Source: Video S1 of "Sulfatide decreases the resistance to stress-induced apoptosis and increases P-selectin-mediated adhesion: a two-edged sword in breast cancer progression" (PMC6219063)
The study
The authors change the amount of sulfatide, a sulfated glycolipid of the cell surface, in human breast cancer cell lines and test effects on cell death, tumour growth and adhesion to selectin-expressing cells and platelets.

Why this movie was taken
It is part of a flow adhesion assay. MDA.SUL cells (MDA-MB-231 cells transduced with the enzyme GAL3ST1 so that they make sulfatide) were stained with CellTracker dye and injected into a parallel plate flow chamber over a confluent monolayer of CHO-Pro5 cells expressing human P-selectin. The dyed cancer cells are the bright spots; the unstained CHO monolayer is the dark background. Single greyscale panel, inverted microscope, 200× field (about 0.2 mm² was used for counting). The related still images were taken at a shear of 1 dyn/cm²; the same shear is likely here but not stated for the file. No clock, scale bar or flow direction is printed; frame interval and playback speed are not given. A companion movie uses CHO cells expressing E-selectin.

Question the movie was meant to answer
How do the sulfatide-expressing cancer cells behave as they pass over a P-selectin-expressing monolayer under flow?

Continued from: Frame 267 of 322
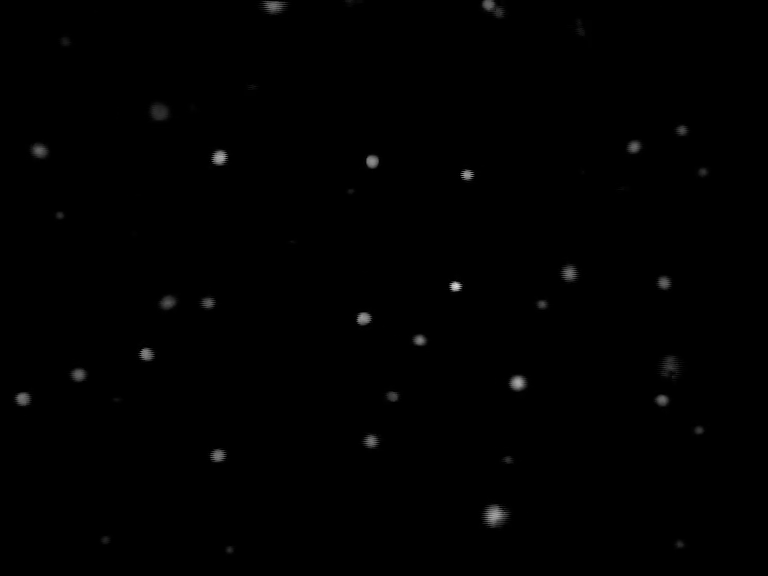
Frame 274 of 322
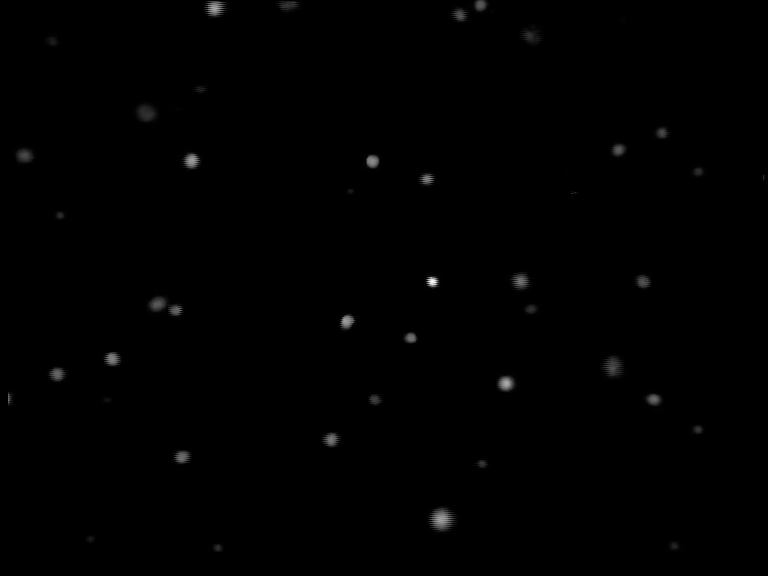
Contact between carcinoma cells still fails to hand a passing cell to the P-selectin surface. The dim cell that met a slow, bright one at the lateral margin draws alongside, then moves past by about a diameter, while its slow partner advances only about half a diameter. They were probably at different heights, and any bond between them was too weak to brake the faster cell. Downstream, another cell closes on a slower neighbour at steady speed and shifts sideways, as if being deflected around it; whether they touch is unclear. A third approaches the held cell without slowing.

Both clumps keep pace at several times the speed of nearby slow cells. The second pulls ahead of the creeping cell and becomes more compact, probably by turning, without capture.

One slow, round cell becomes slanted while advancing about its own diameter, which fits rolling or slow tumbling near the wall. The held cell, two faint bodies and small upstream body remain in place; no new arrest appears.

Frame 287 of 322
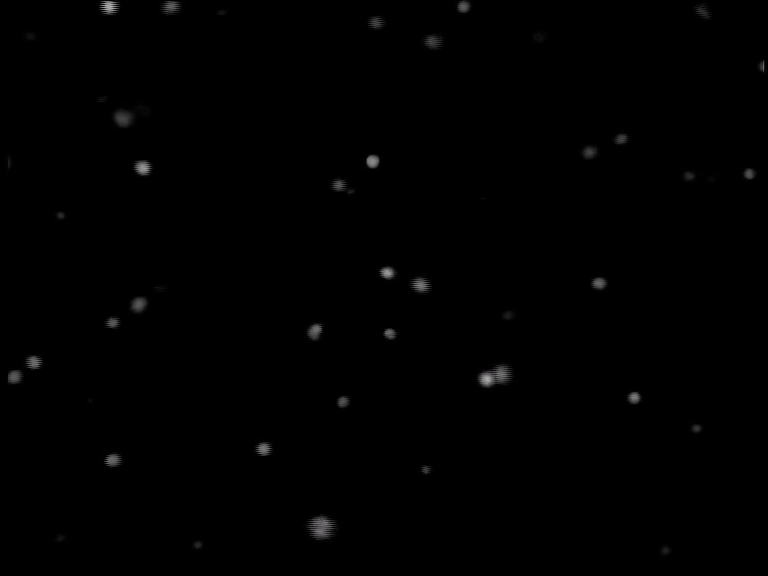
The passing carcinoma cells slip past slower ones as before, and the P-selectin surface makes no new arrest. The cell approaching the held one passes close beside it and then the adjacent faint body at nearly constant speed. Even within the same patch of monolayer, then, attachment depends on the individual cell, perhaps on its sulfatide content or closeness to the wall.

Downstream, a smaller cell overlaps a slow, larger one, then emerges ahead after travelling about three times as far, again without a pause. The second clump reaches a bright, creeping cell and just touches or overlaps it; whether they interact is not yet clear. The first clump becomes lobed again but keeps pace.

The slow, slanted cell, probably a doublet, advances about two of its diameters while keeping its tilt. This weakens my suggestion that it was rolling end over end, although spinning about its long axis would be hard to see. The held cell, two faint bodies and small upstream body hardly move.

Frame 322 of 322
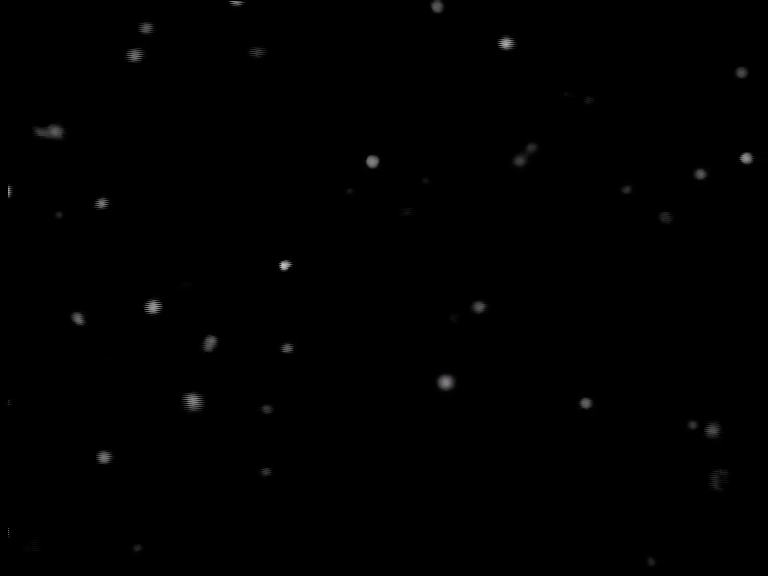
The carcinoma cells meet and part again, and the P-selectin surface makes no new firm arrest by the movie's end. The second clump passes the creeping cell it had reached, then a smaller one, at nearly steady speed. The creeping cell advances only about two diameters or slightly more and is not dragged along, so neither contact formed a lasting bond. The first clump leaves the field without slowing. One dim upstream cell brightens as it travels, probably settling, but keeps its pace. A single cell that had been creeping more than doubles its speed in the last frames with no neighbour touching it, while its neighbours keep pace; bond rupture or lift from the wall could free it like this.

A doublet that had kept its tilt now swings to the opposite slant and back over about six diameters. This is far more travel than slip-free rolling allows for roughly half a turn, so it favours tumbling.

The held cell and two faint bodies remain fixed, and the small upstream body barely shifts. In this stretch, MDA.SUL cells mostly pass, some slowly; sustained retention is rare. Slow passage may involve brief sulfatide–P-selectin bonds, but a sulfatide-negative control is needed to separate these from near-wall flow or other ligands.

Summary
MDA.SUL cells carry sulfatide, a membrane-close anionic glycolipid, over P-selectin. Retention requires enough short-lived bonds to balance drag. There is no clock, so times are frame numbers. One bright cell drifts in at moderate speed, brakes smoothly from frame 1 to about 60 over some ten diameters, and then stays put to frame 322. One faint body keeps its place near the downstream edge from the start; a second creeps, slows beside the held cell from about 83, and is fixed from about 180. A small upstream body enters near 151, brakes to about a sixth of its peak speed by 222, then creeps about 1.5 of its own diameters to 322. Another small body nearly halts twice (about 98–108 and 138–168), then moves off several times faster by 208.

Most other cells pass, some quickly and some slowly. A cell braking beside the held one leaves about five times faster after slipping round it (105–120). One cell stops for about six frames (186–192), then exits by about 206. From 196 to 226 nearly all cells slow together by about a quarter, which suggests reduced perfusion. Cells and clumps overtake slower neighbours (242–322) without lasting capture. Elongated bodies turn as they advance, mostly too far per turn for slip-free rolling.

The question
Partly answered. Under flow, most sulfatide-expressing cells pass over the P-selectin monolayer, many slowly; one bright cell brakes and is durably held (about 60–322), another stops briefly (186–192), and a few small bodies are held or move in a stop-and-go way. Pauses followed by release fit transient tethering. Gradual slowing is weaker evidence: most tracked cells lose speed as they cross, as settling into slower near-wall flow or falling perfusion would produce. In the companion movie over E-selectin, cells pass with a similar typical speed per frame and also slow gradually, so slow passage is not peculiar to P-selectin; there, no bright cell is held for long, though one dimmer body is held for about 100 frames. Whether the two movies share the same flow and frame interval is not stated. Rolling is not demonstrated: cell rotation is rarely resolved, and most turning bodies travel as tumbling predicts (164, 267, 322). The movie cannot show that sulfatide or P-selectin causes the retention, because it has no GAL3ST1-negative cells, selectin-negative CHO cells or blocking antibody, and MDA-MB-231 cells also carry P-selectin-binding chondroitin sulfate (PMC3218947). With scale and frame interval unknown, absolute speeds and bond lifetimes cannot be measured.

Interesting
1. The cells differ in retention: one stays held while others pass close by (115, 242, 287). P-selectin binds sulfatide liposomes only above a threshold density (PMC6722823), so cell-to-cell variation in surface sulfatide might split the population this sharply. Other P-selectin ligands, height or the local monolayer could also explain it. The difference is clear, its cause unknown. Test: stain live cells for surface sulfatide, track each one, and image P-selectin and cell height.

2. Contact between cancer cells does not visibly promote capture, and may even free a slow cell. Pairs separate (226–249), clumps pass slow cells (287–322), and one slow cell speeds up fivefold on slipping round the held cell (105–120), perhaps lifted into faster fluid. Cell–cell bonds may be too weak here to recruit passing cells, unlike secondary tethering in leukocytes. I am moderately sure, since many overlaps may be at different heights. Test: side-view or confocal imaging, with platelets added as possible bridges.

3. Small faint bodies are held, creep or stop and start disproportionately often. Fragments or vesicles carrying sulfatide might bind selectin where whole cells cannot, but low drag alone could suffice. I am unsure even of their identity. Test: sort them, stain for membrane, DNA and sulfatide, and perfuse over P-selectin with and without blocking antibody.

